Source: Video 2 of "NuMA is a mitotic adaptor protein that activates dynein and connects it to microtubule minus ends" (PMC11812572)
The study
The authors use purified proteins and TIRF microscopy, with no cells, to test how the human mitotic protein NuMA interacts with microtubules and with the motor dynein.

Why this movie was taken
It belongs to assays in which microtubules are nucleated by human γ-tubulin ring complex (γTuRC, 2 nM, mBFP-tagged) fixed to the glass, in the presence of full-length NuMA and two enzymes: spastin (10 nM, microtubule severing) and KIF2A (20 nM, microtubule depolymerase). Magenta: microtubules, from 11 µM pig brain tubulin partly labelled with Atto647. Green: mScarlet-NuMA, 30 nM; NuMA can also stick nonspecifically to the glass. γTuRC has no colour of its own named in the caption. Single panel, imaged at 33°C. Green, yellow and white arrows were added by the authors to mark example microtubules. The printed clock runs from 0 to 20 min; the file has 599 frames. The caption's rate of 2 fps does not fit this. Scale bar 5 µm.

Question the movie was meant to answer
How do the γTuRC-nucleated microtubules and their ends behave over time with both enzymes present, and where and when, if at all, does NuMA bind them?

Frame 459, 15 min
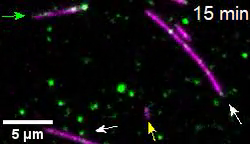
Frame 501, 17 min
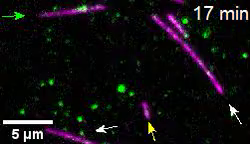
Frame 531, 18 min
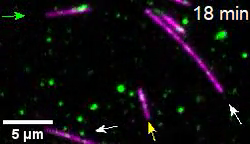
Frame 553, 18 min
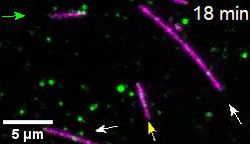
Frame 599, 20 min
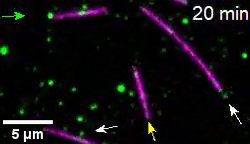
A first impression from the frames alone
Minus-end erosion becomes undetectable when NuMA appears. Seen: the end keeps receding through frames 501–553, about 0.4 µm/min on average, then holds the same position from 564 to 599 with NuMA on it while the other end grows. Inference: NuMA could block KIF2A access or stabilise terminal subunits, which would be a functional effect beyond localisation. Erosion is irregular and shorter pauses occurred without NuMA, so NuMA may simply have arrived during a pause. It may also have pinned the end to the glass.

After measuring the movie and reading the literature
NuMA stops minus-end shrinkage, as the paper reports
One microtubule end that was slowly being eaten away stopped receding within seconds of the protein NuMA appearing on it; the source paper already shows this very example and draws this conclusion, though one example alone cannot rule out a chance pause.

What cannot be settled comes first. This is one microtubule with one stable NuMA arrival and an 84 s hold. Aligning many ends to arrival, titrating KIF2A and labelling KIF2A cannot be done with this file, and the two other movies opened contain no KIF2A. One measurement speaks against a simple reading: the NuMA-free white-arrow end also has slow spells, with 37% of its 84 s windows below 0.1 µm/min.

The event itself is real. A microtubule freed from gammaTuRC is eaten from its minus end while its plus end grows. The green-arrow minus edge moved from about 31 px near frame 380 to 51.7 px by frame 555, at about 0.6 µm/min over frames 501-553, at the low end of published KIF2A rates. Fixed lattice speckles show loss of subunits rather than sliding. NuMA switched on at frame 557 and filled within about 20 s. Afterwards the edge moved at 0.04-0.12 µm/min, depending on how green leakage is corrected. The change-point falls between frames 546 and 565, so the stop coincides with NuMA but cannot be placed before or after it.

A coincidental pause is disfavoured because this end showed no comparable window after frame 430, but the white-arrow end keeps it alive. Pinning to glass is disfavoured because the spot's sideways movement is several times that of glass clusters and follows the microtubule (r about 0.62-0.65; six glass spots -0.29 to 0.44). Earlier, weaker NuMA visits did not clearly stop erosion.

None of this is new. The paper says NuMA accumulation 'stopped their KIF2A-driven minus-end depolymerization', proposes competition with KIF2A and labels this example in the caption. Fig. 6C, and probably the middle capped kymograph of 6B, print this microtubule. Fig. 4 shows the related block of minus-end growth and Fig. 5 the lack of NuMA on gammaTuRC-capped ends.

Two limits of the published evidence follow by inference. Capping was scored as accumulation plus arrest, so NuMA arriving without arrest may not be counted; and lifetime is counted from release, so a microtubule must survive to be capped. Arrival-aligned rates would address both. The verdict is that the observation is confirmed, its cause is supported mainly by the authors' counts rather than by this trace, the mechanism is untested here, and the finding is the movie's intended conclusion.

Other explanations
1) Chance pause with NuMA arriving during it: about 15%. For: 37% of 84 s windows of the NuMA-free white-arrow end are below 0.1 µm/min, this end was slow early (10% of 70), and the change-point may precede NuMA. Against: this end had no such window after frame 430 and was receding at about 0.6 µm/min until the stop. 2) Pinning to glass by an adsorbed NuMA cluster: about 10% as main cause; may coexist. For: x jitter (0.19 px) and brightness within the range of glass clusters. Against: y standard deviation 0.67-0.71 px against 0.11-0.21 for glass spots; correlation with microtubule y is 0.62-0.65, against -0.29 to 0.44 for six glass spots. One glass spot reached 0.44, so the correlation alone is modest evidence. New persistent bright spots on lattice-free glass were rare (about 3 candidates in 139 µm² over 20 min), but the paper gives about 12% chance co-localisation. 3) Codec leakage: explains the false backward jump and the residual uncertainty, not the whole stop (under 5%). 4) Enzyme exhaustion: unlikely, the white-arrow end still recedes in 513-597.

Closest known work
Nearest: PMC11812572 (opened), the source paper: same microtubule, same claim, same proposed mechanism. Left as new: only the measured rate change and timing for this one end. PMC10450741 Henkin 2023 (passages opened): KIF2A erodes uncapped minus ends at 10-30 nm/s (here about 10 nm/s) and gammaTuRC shields them; no NuMA in the passages read. PMC11623564 (passages opened): NuMA C-terminus caps minus ends and almost stops growth; no KIF2A in the passages read. Abstract only: PMC10940162 (CAMSAPs), PMC5706958 (NuMA at new minus ends in cells).

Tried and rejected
Two white-arrow end trackers failed (the first locked on the printed arrow; the second drifted onto it late; the script in a check crashed); replaced by an error-function fit that stops short of the arrow. An unsubtracted fit gave a false 0.3-0.4 µm backward jump, traced to green leaking into red/blue. Yellow-arrow end tracking was unusable. Sliding rejected: lattice speckle stripes stay fixed while the minus end recedes. My earlier count of three further capped kymographs in Fig. 6B was corrected to two. Side note, not pursued: after shrinkages near frames 440, 508 and 545 the plus end stopped near a NuMA patch at x about 80-84 and regrew.

